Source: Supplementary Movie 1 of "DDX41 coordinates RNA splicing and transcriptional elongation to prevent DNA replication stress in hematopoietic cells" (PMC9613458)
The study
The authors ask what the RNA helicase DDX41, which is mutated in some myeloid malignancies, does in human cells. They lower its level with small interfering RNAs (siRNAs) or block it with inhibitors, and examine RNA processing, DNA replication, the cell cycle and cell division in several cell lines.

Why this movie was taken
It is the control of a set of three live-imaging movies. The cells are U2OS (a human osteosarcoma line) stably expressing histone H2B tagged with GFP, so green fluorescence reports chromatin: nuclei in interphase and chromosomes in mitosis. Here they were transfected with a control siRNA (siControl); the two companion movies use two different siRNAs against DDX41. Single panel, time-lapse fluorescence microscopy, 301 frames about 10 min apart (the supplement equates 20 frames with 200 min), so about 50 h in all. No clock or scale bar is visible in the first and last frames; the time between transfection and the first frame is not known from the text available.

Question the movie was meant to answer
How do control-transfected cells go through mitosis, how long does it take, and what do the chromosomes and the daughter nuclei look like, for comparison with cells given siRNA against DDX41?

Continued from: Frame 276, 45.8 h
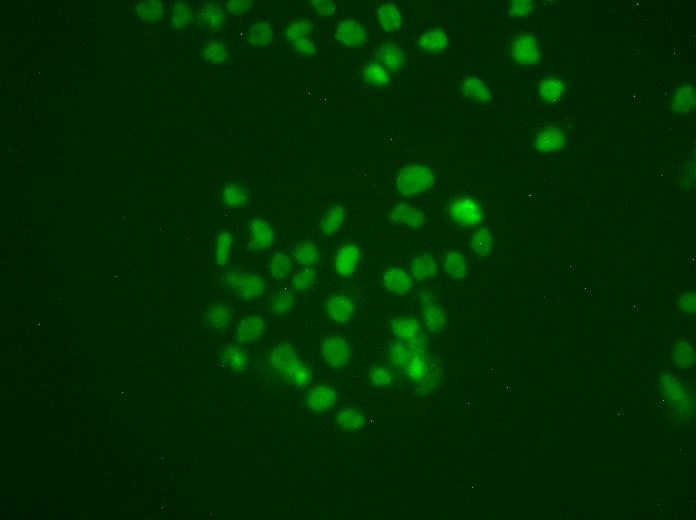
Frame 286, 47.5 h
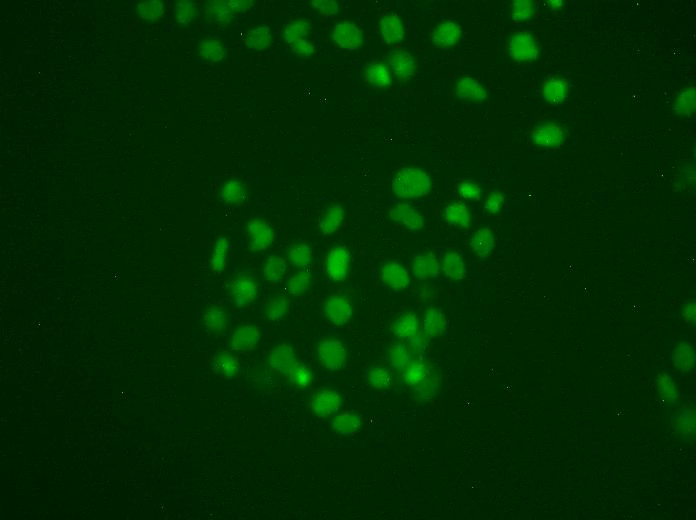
The very bright cell at the colony's right edge does enter mitosis, but on what is probably a tripolar spindle. Its chromatin condenses into an intense three-armed figure by 46.2–46.3 h, as expected when chromosomes align between three poles, and by 46.7 h three separate masses have replaced it. They move apart, dim and broaden by 47.5 h into three small nuclei, one larger than the others, so chromosomes were probably shared unequally. No bridge is evident, and H2B cannot show how many cells cytokinesis produced; in colorectal cancer lines, 40–67% of multipolar segregations failed cytokinesis [PMC2719800].

Extra centrosomes are a common cause. The nucleus was not exceptional at the start: it grew in size and about doubled its H2B-GFP over 46 h without dividing, ending with about 1.5 times the total of the neighbour that divided normally at 42.3 h. A very long interphase could allow excess centrosomes or DNA to build up, but inherited extra centrosomes or high expression would fit too. Segregation came within about an hour of the first visible condensation, consistent with a checkpoint that monitors kinetochore attachment rather than pole number. Control U2OS cells thus have some background of multipolar division.

The lower-edge core sharpens again by 46.7 h to a compact, bright body as small as before 38.5 h, so its earlier halo was largely focus or overlap. Chromatin still condensed after 18 h, never reforming a nucleus, favours a dead cell over slippage.

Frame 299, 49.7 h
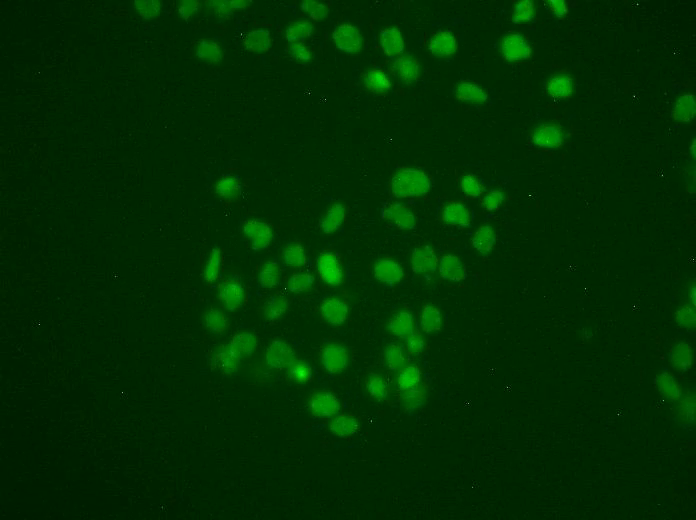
These control cells are almost all in interphase over these two hours: none forms a plate or divides. The three nuclei from the probable tripolar mitosis stay separate, and the smaller two broaden as their chromatin decondenses, while the largest is lobed. They survive at least three hours after segregating, too short a time to show whether any chromosome imbalance harms them.

In the crowded right-side group, the bright region sharpens into a smooth oval as it shifts against the dim nucleus, confirming two overlapping nuclei. The lower-edge core stays compact and bright. The lower-left cell, whose chromatin has been rounded around a bright core since about 38 h, breaks into dim, mottled chromatin from 48.7 h, as a dying cell would. A bright, compact body passes left of the colony at 48.7–49.0 h and is gone by 49.2 h, probably a detached mitotic or dying cell.

The colony has grown from 24 to roughly 35 resolvable nuclei since 5.7 h. The divisions followed since then, sixteen bipolar and one tripolar, would give about 42, so cell death and overlap account for much of the shortfall, alongside slow cycling. For comparison with DDX41 knockdown, typical divisions here segregate within about an hour, but several cells condense and break down without dividing, so the control background is not negligible.

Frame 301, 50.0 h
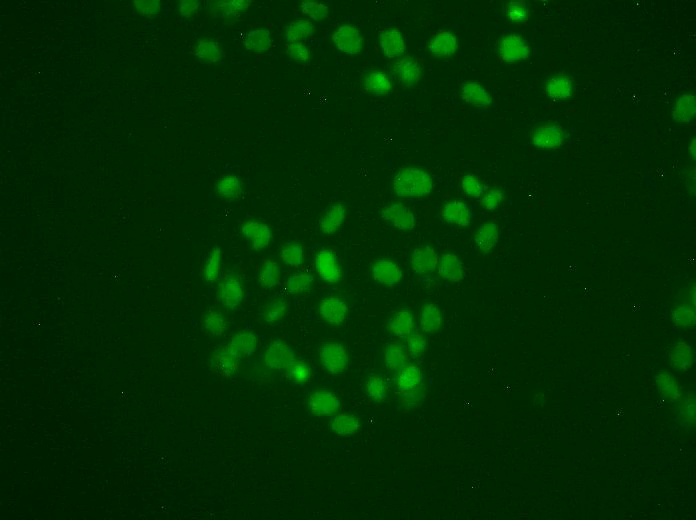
One more control cell, in the upper-right group at the field's edge, probably enters mitosis as the movie ends. Its nucleus is uneven and angular at 49.7 h, less extended at 49.8 h and replaced by a small, intense chromatin mass at 50.0 h. That is how quickly chromosomes compacted in the earlier divisions, so prometaphase or early metaphase is likely, with condensation perhaps already under way at 49.7 h. Collapse in a dying cell could look similar, and the recording stops before anaphase could decide.

The other cells show no clear change over these 20 min. The three nuclei from the probable tripolar mitosis stay separate, the largest still lobed, and the lower-edge core remains compact. The control cells are thus probably still entering mitosis after 50 h, so neither imaging nor control transfection has evidently blocked cycling.

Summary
H2B-GFP in nucleosomes reports chromosome state: diffuse in interphase nuclei, compact and bright in mitosis. Chromosomes condense and align, and once the spindle checkpoint is satisfied, sister chromatids separate and the daughters' chromatin decondenses. These control U2OS cells repeat this for 50 h. Three divide by 2.2 h, others follow singly or in small groups, and mitoses cluster at about 26–29 h. One tracked daughter of the 1.0-h anaphase condenses again at about 26.7 h, fitting a cycle of roughly a day, but two right-edge cells do not divide until 42.3 and 46.7 h. The main colony grows from 24 to about 35 resolvable nuclei, fewer than the roughly 42 its divisions would give.

Exceptions are not rare. Two sister nuclei become compact and lobed at 14.0 h and later fade; single cells condense and break down at about 22.8, 27.3, 35.2, 37.7 and 38 h; and a lower-edge cell stays condensed from 28.8 h to the end. Most are probably deaths. A bright cell divides on a probable tripolar spindle at 46.2–46.7 h. Another cell probably enters mitosis at 50.0 h, so cycling has not stopped.

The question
The movie answers this partly. Most followed control cells align their chromosomes in a plate and segregate them within about an hour of condensation, sometimes 80 min (38.7–40.0 h). Two separate, smooth daughter nuclei then form over the next hour or so. The clearest sequences run at 0.7–1.5, 28.0–29.5, 38.2–39.5 and 41.3–43.5 h. No bridges or lagging chromosomes were evident, and 10-min sampling and defocus would hide small ones. One daughter, from the upper-right group's division at 5.3 h, carries a small body like a micronucleus from about 10 h to the end. Condensation without division, one probable tripolar division and one probable micronucleus set a control background. One field gives no reliable rate, and any effect of DDX41 loss requires the companion movies.

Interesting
First, the probable tripolar division came from a nucleus that was unexceptional at the start but about doubled its H2B-GFP over 46 h without dividing, ending about 1.5 times above a neighbour that then divided normally. I am fairly confident of three chromatin masses, less of the cause: a long interphase, excess DNA or centrosomes, or high expression. Centrin and tubulin imaging, DNA quantification and longer tracking would test it.

Second, control cells seem to die from interphase. The nuclei that collapse at 14.0, 22.8 and 35.2 h are about 13.5, under 6 and under 8 h old, too young for another mitosis. The lower-edge cell, about 27 h old, could instead have died in mitosis, but its compact mass never reforms a nucleus in 21 h, which argues against slippage. Transfection stress, illumination or ordinary turnover could be responsible, and nothing here separates them. Caspase and cyclin B reporters, and an untransfected, less-illuminated control, would.

Third, a very large nucleus at the colony's top can be followed through the whole movie. It never divides and its total H2B-GFP stays nearly flat, about 2.5 times the colony median, while the two right-edge cells' signal rises. It is probably a polyploid cell out of cycle, or cycling very slowly. A FUCCI reporter, EdU incorporation, p21 staining and DNA content would test it.

